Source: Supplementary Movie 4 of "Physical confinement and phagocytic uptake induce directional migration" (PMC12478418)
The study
The authors culture mouse microglia-like BV-2 cells on fibronectin-coated glass, either free in liquid medium or confined under a soft 1% agarose layer, give them antibody-coated beads, and test how confinement, the cytoskeleton and adhesion affect bead uptake and cell movement.

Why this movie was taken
It tests the role of actin filaments, using cytochalasin D (1 µM), a drug that inhibits new actin filament formation; DMSO is the vehicle control. Four labelled panels: top left, DMSO in media; top right, DMSO confined; bottom left, cytochalasin D in media; bottom right, cytochalasin D confined. Grey is relief-contrast transmitted light. The small dark dots are 2 µm beads coated with mouse IgG carrying pHrodo; red is pHrodo, which fluoresces in acidic compartments such as the phagolysosome and so reports internalised beads. 20x objective, one frame every 10 min for 8 h (49 frames). Scale bar 50 µm.

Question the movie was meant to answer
How do cell shape, movement and bead uptake over time compare with and without cytochalasin D, in media and under confinement?

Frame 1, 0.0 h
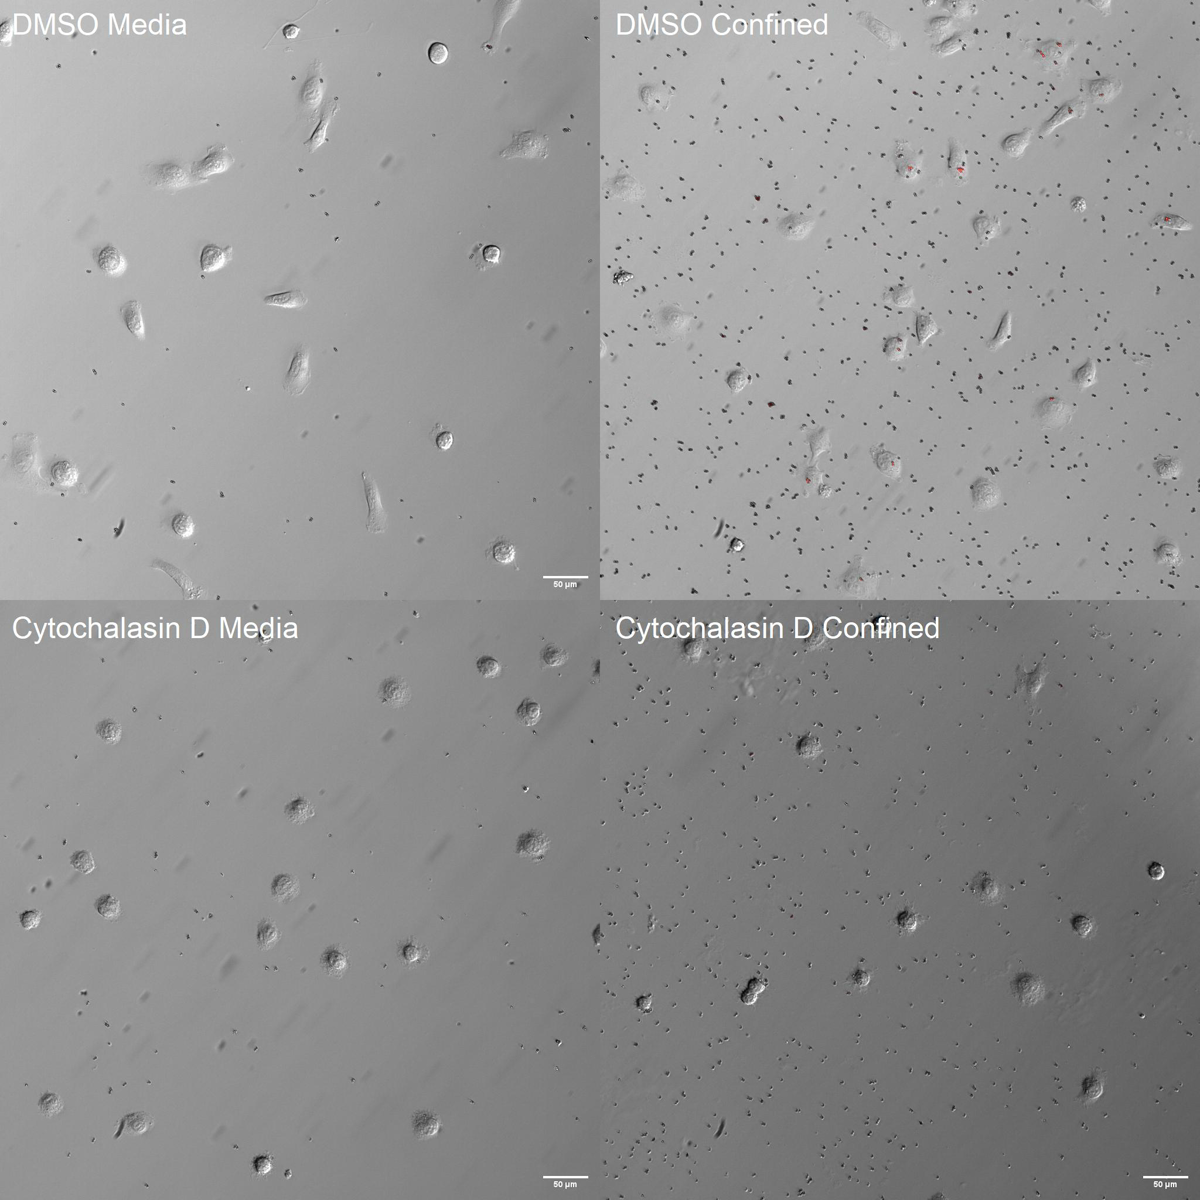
BV-2 cells are microglia-like phagocytes that crawl and eat with the same machinery. Actin polymerising at the leading edge pushes out protrusions, integrins grip the fibronectin, and Fcγ receptors binding the IgG on a bead normally trigger an actin-driven cup that wraps it. The phagosome then acidifies, so pHrodo reports beads that were swallowed and matured, not beads merely touched. Cytochalasin D caps filament barbed ends and so should undercut both tasks; the agarose asks whether pressing the cell against the glass changes how much it depends on actin.

The drug's effect on shape is already established. Vehicle cells in media are a mixture of spindle-shaped, fan-shaped and rounded cells, so many have a front and rear, whereas nearly all treated cells in media are round and compact, as expected when cortical and protrusive actin fails. Confined vehicle cells are mostly broad and flat, and about ten already carry pHrodo signal, so uptake and acidification began before filming. Confined treated cells remain mostly rounded, though a few near the top are thin and ragged, and none shows clear signal. Bead supply is uneven: beads are densest around confined vehicle cells and sparse in both media panels, where blurred ones probably still float, so encounter rate also limits uptake.

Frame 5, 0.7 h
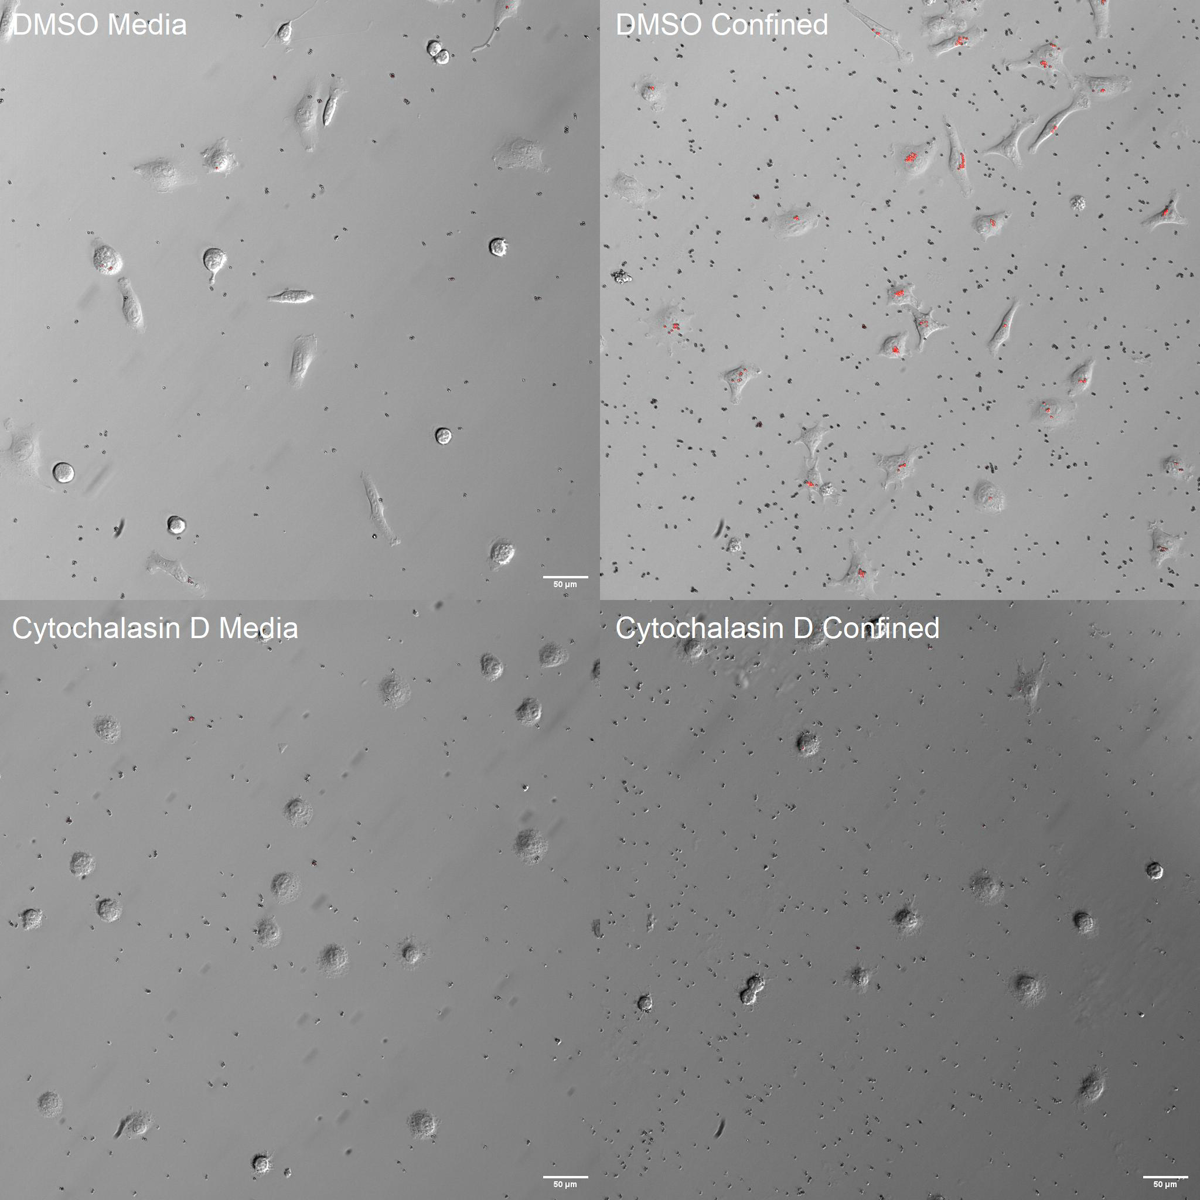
The confined vehicle cells are eating and remodelling at once. Most now hold pHrodo signal, often as several puncta beside the nucleus, so beads swallowed before or during this interval have reached acidic compartments; inward transport along microtubules probably gathers them there. The same cells have gone from smooth outlines to angular or elongated shapes with several thin protrusions, so actin assembly can serve spreading and uptake together.

In vehicle media, more beads have come into focus on the glass, supporting the idea that they were still settling, and the first faint signals appear in only a few cells. One smooth, round cell becomes a pair by 0.3 h, probably by division, and two others round up, perhaps entering mitosis.

Treated cells in both panels stay nearly in place. In media they show no pHrodo signal, and under agarose only one rounded cell has gained a single faint punctum. Beads lie all around the confined treated cells, so the shortage of signal is not simply missing supply, though fewer contacts or slowed acidification could contribute. One ragged confined cell still changes its thin extensions, so its shape is not wholly frozen.

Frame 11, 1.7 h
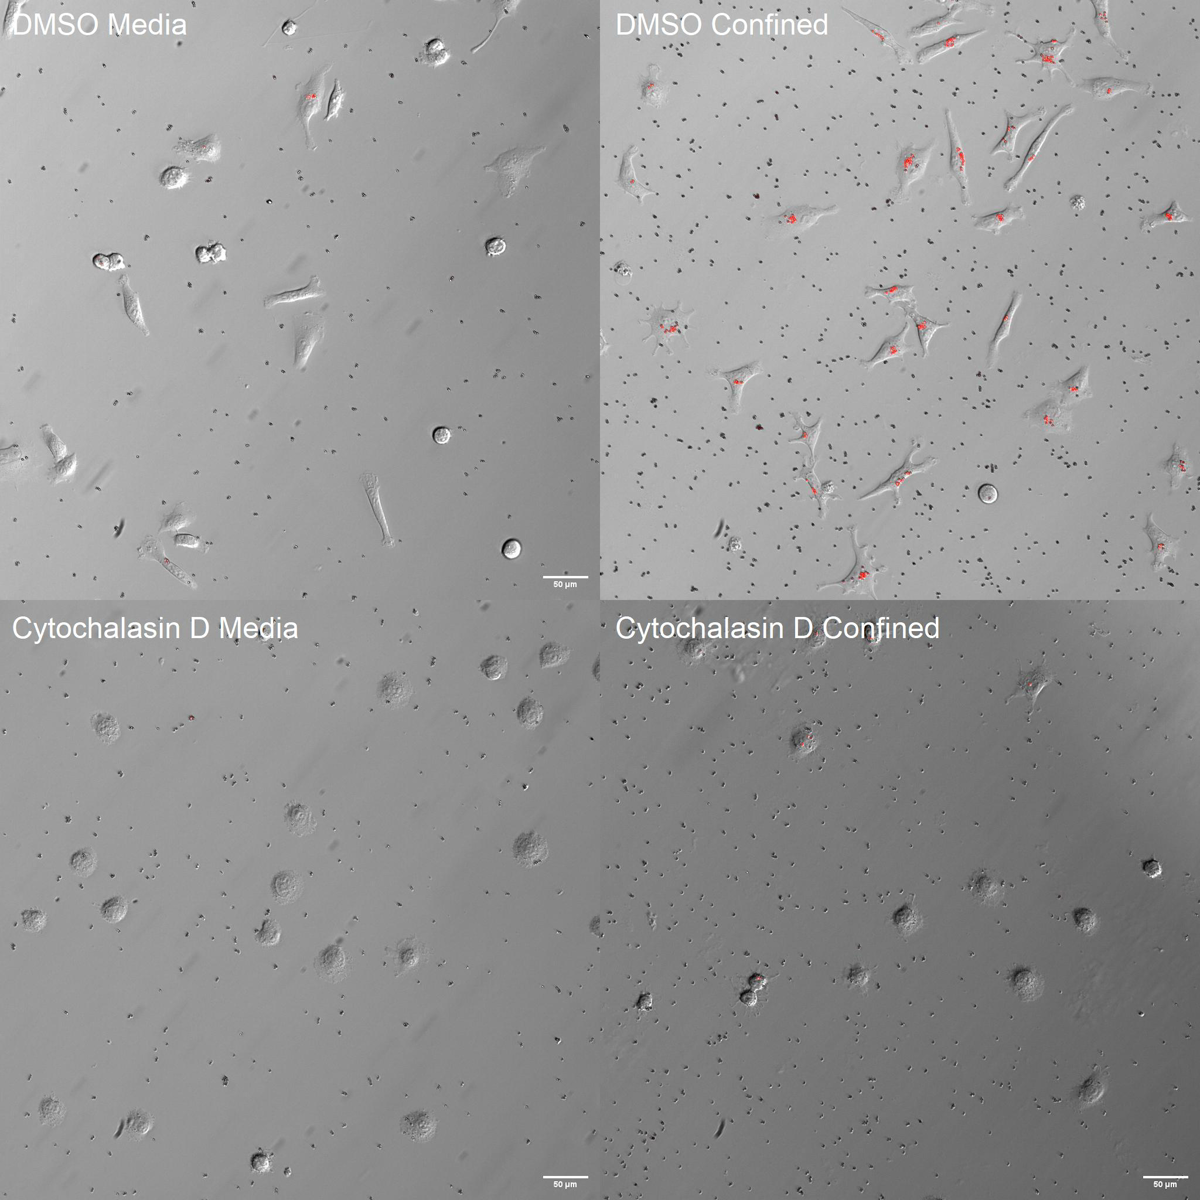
Confined cells given cytochalasin D now show that the drug's block on uptake is incomplete. Faint pHrodo puncta lie in about five of them, including rounded cells, one of a touching pair and the ragged one, so some beads have reached acidic compartments, while treated cells in media still show no clear signal. Residual actin could build slow cups, and agarose may help by holding beads against the membrane, though beads are also more plentiful there. Treated cells still barely move.

Confined vehicle cells remain far ahead: nearly all carry signal, often in larger clusters, and many have stretched into long or branched shapes. One has rounded into a smooth sphere, probably entering mitosis.

Vehicle cells in media are busy dividing, which supports the earlier mitosis reading. Both of the cells that had rounded cleave at about 0.8 h, and their daughters flatten again by 1.5–1.7 h; two more cells pull in, round up and split at about 1.3 and 1.7 h. One of these already held pHrodo signal, so having eaten does not prevent division. Rounded cells are poor at spreading and probably at feeding, which may add to the low uptake here.

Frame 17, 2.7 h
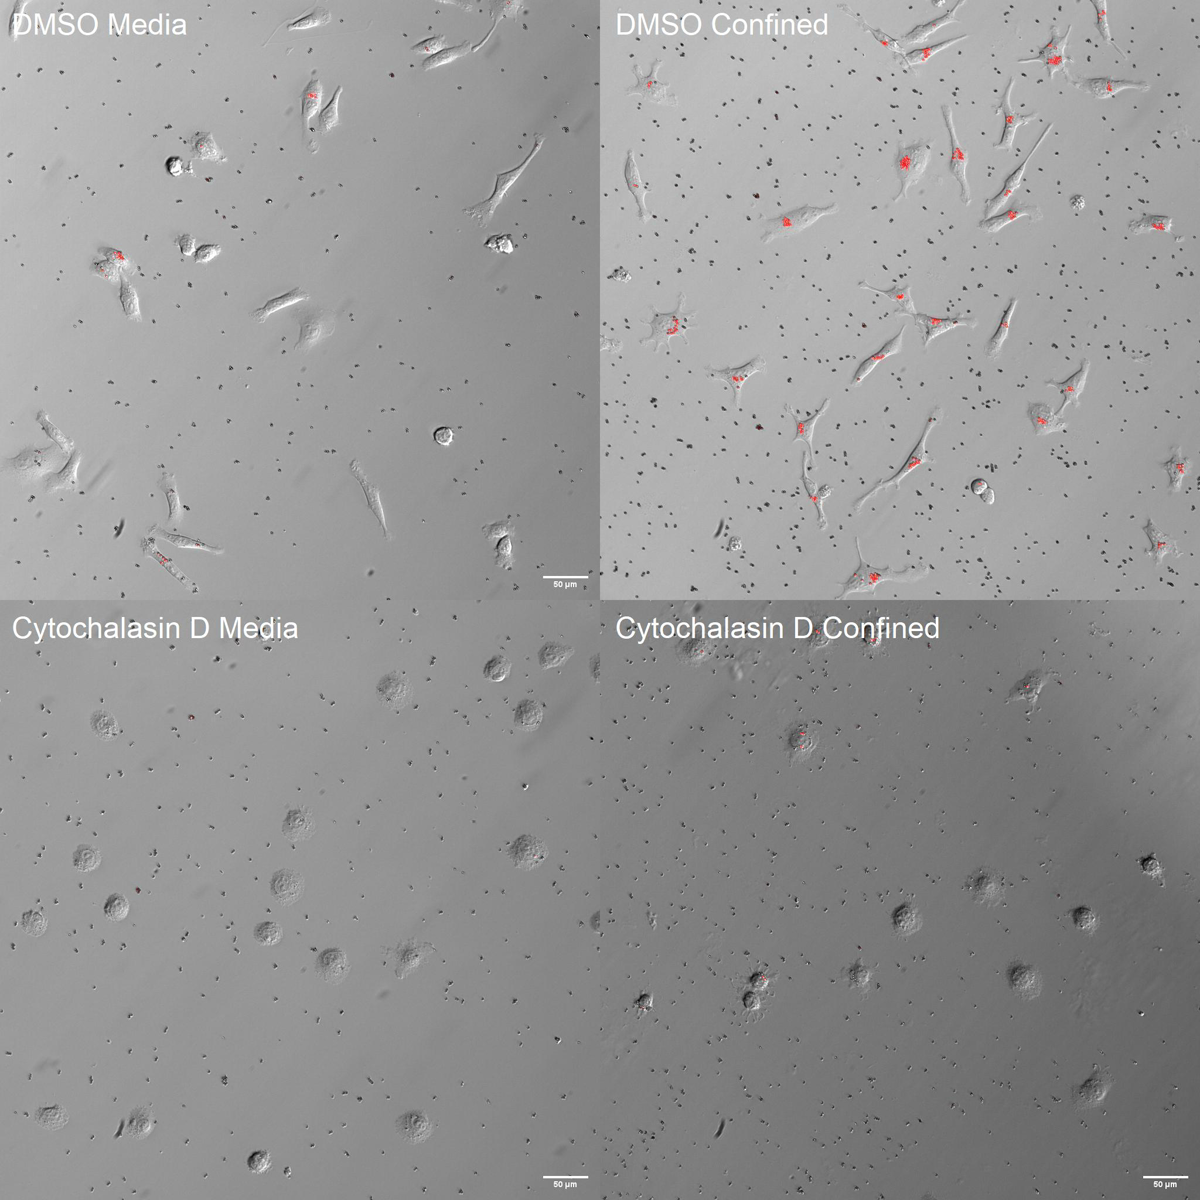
Vehicle cells keep cycling between dividing, spreading and eating, and the sphere under agarose confirms the mitosis reading: it splits at about 2.3 h, so confinement does not prevent rounding or cytokinesis. In media, two more spheres split at about 1.8 and 2.5 h, and another appears to be dividing at 2.7 h. The earlier pHrodo-bearing pair flattens again with signal in both daughters, brighter in one, so phagosomes were probably shared unequally, with further maturation or uptake adding signal. A nearby spindle cell contracts into a compact body by 2.0 h, then re-extends, as expected of protrusion alternating with myosin-driven retraction.

Confined vehicle cells reshape their processes, and their signal gathers into denser clusters near the cell centre, consistent with continued uptake, acidification and inward transport.

Treated cells remain almost stationary. Under agarose, signal stays weak and largely restricted to the same few cells, suggesting rare, slow uptake; the touching pair now has a fringe of thin projections and one compact cell has grown short spikes, so the edge can still remodel. In treated media, two faintly glowing specks lie on the glass outside any cell, but a third faint punctum sits inside the outline of one large rounded cell, the first plausible uptake there, although a bead on its surface cannot be excluded.

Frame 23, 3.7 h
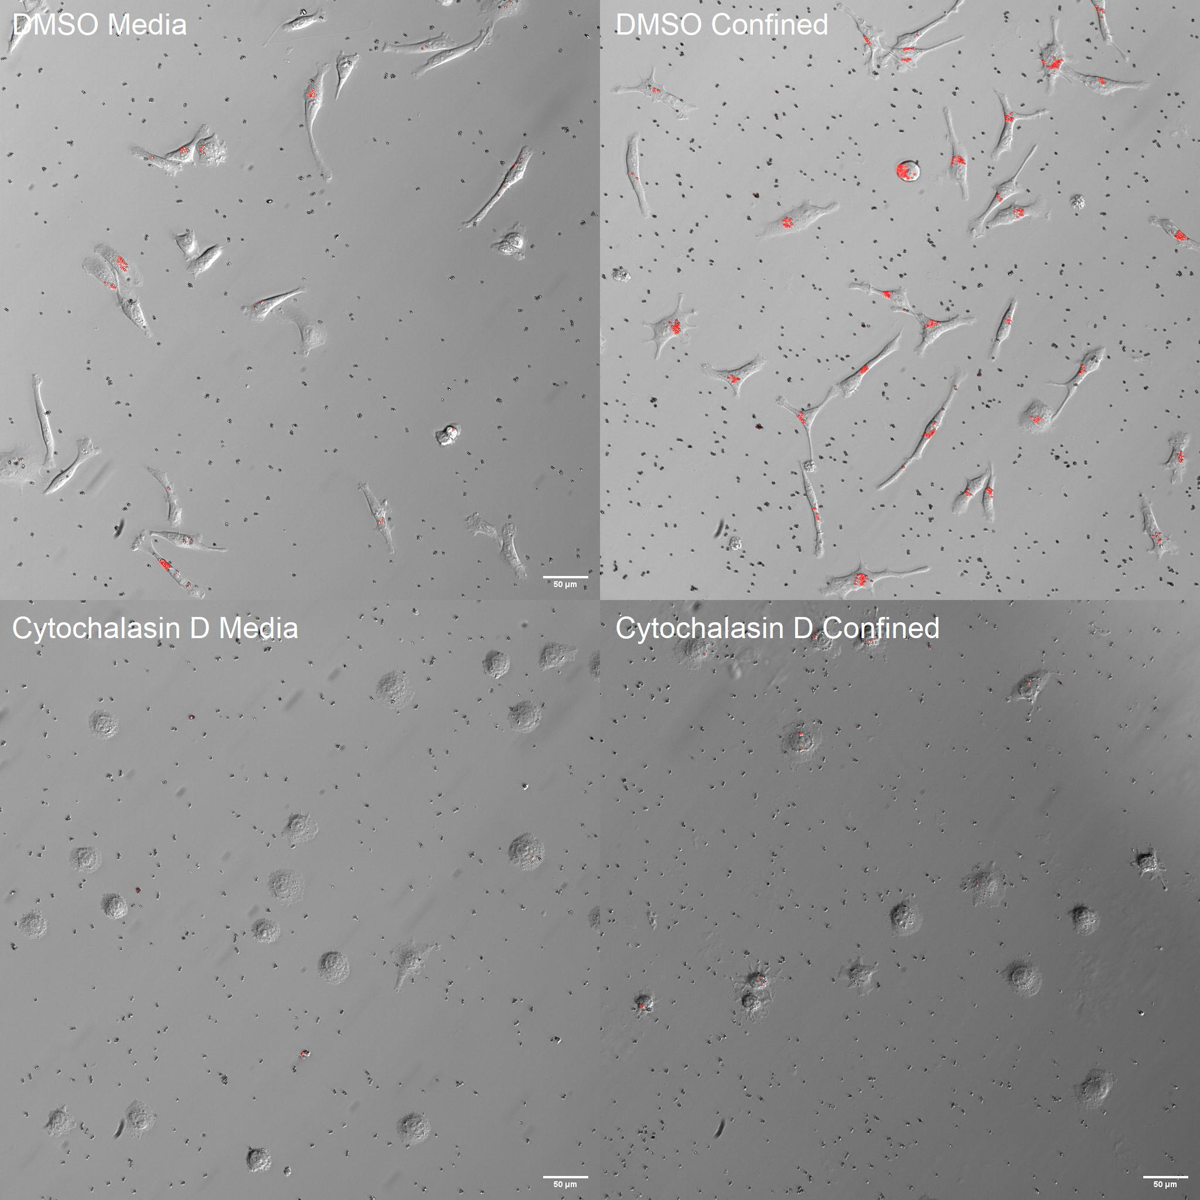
Vehicle cells in media are now catching up in feeding as beads settle and dividing cells spread again. At least five cells gain clear pHrodo puncta, including a long spindle cell first marked around 3.2 h, so a moving cell without confinement can engulf and acidify beads; the slow start probably reflected bead encounter as much as ability. Another sphere splits at about 3.2–3.3 h, while the earlier pairs flatten and elongate at different rates.

Under agarose, the daughters from the 2.3 h division have become two elongated cells, each with pHrodo signal. They may have inherited phagosomes that became visible on flattening, or eaten since. A heavily loaded neighbour rounds into a sphere by 3.5 h, probably for mitosis, keeping its cargo.

Treated confined cells remain nearly stationary, but faint puncta now mark a few more of them, supporting slow, leaky uptake. In treated media, the faint punctum stays within the same rounded cell, which favours internalisation over a chance overlap; a bright new speck elsewhere lies away from any cell and says nothing about engulfment. One or two treated cells there have become more irregular.

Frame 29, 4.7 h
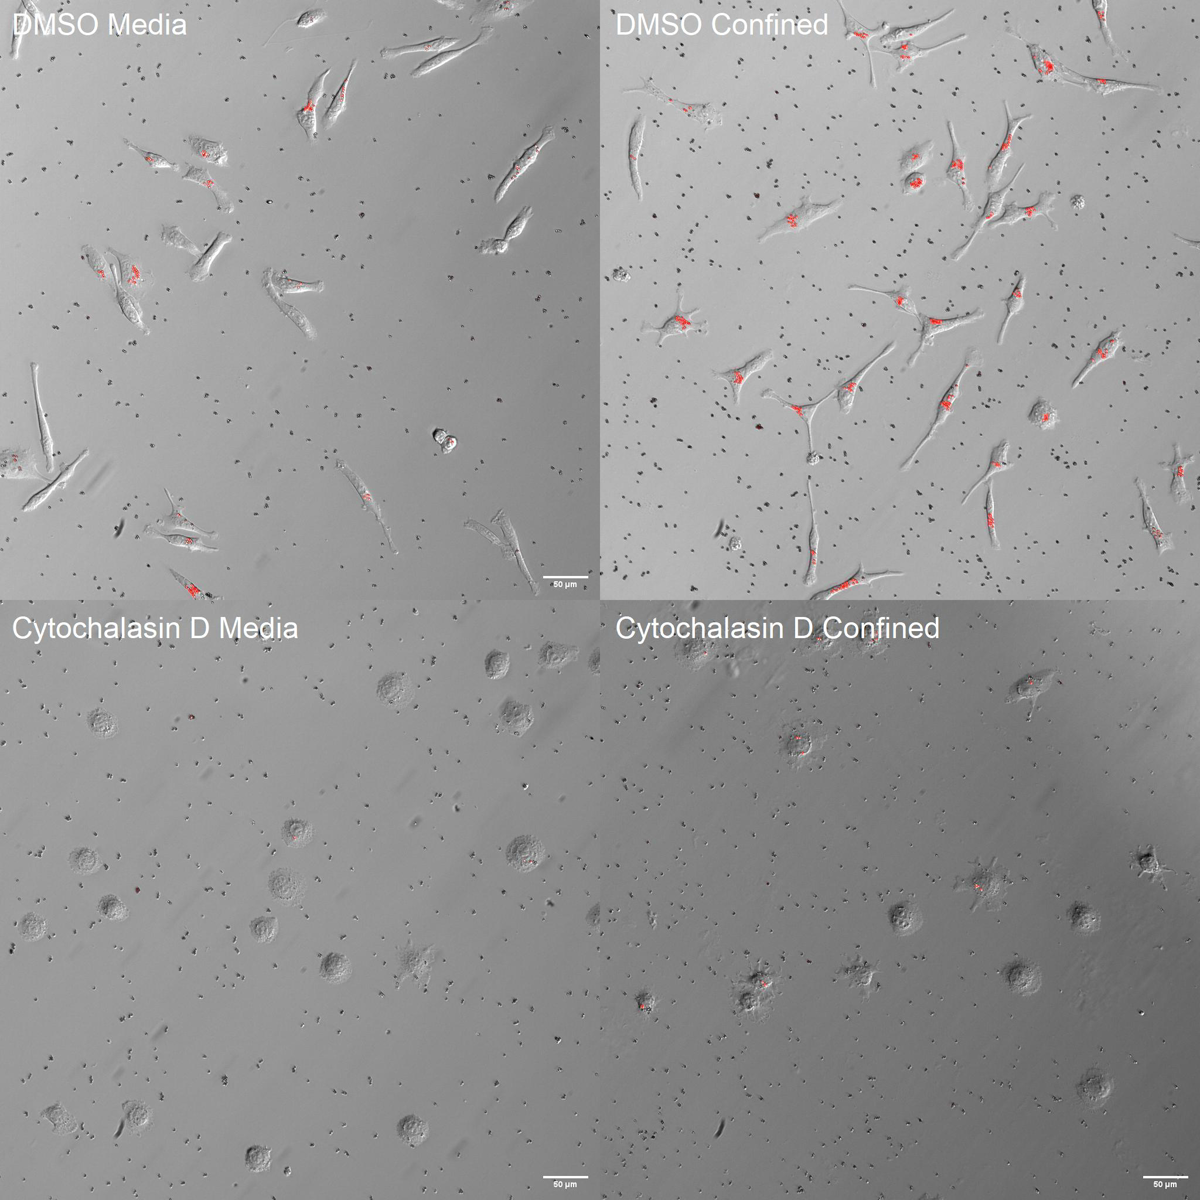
Vehicle cells keep eating and dividing with cargo on board. Under agarose the heavily loaded sphere begins to cleave at about 3.8 h and is two cells by 4.0 h, confirming mitosis. Both daughters hold pHrodo signal, but one has about twice as much as the other, so phagosomes are passed on though not evenly. The lightly loaded daughter flattens within about half an hour, while the heavily loaded one stays round until about 4.7 h. Neighbouring confined cells shorten tails or slide past one another while keeping compact central clusters.

In media, one signal-bearing spindle cell contracts into a compact body by about 4.2 h, then spreads again by 4.7 h without dividing, so rounding alone does not prove mitosis. Three touching cells pull apart, each carrying signal. The pair born at about 3.2–3.3 h is still round more than an hour later, perhaps struggling to re-adhere.

Treated cells barely migrate but are not inert. Under agarose, spiky, ragged edges spread to more of them, probably from residual actin or microtubules pushing a weakened cortex. In treated media, a second cell now holds faint signal within its outline alongside the first, strengthening the case for slow uptake there, although surface debris is possible; the bright speck noted earlier has gone, consistent with loose material.

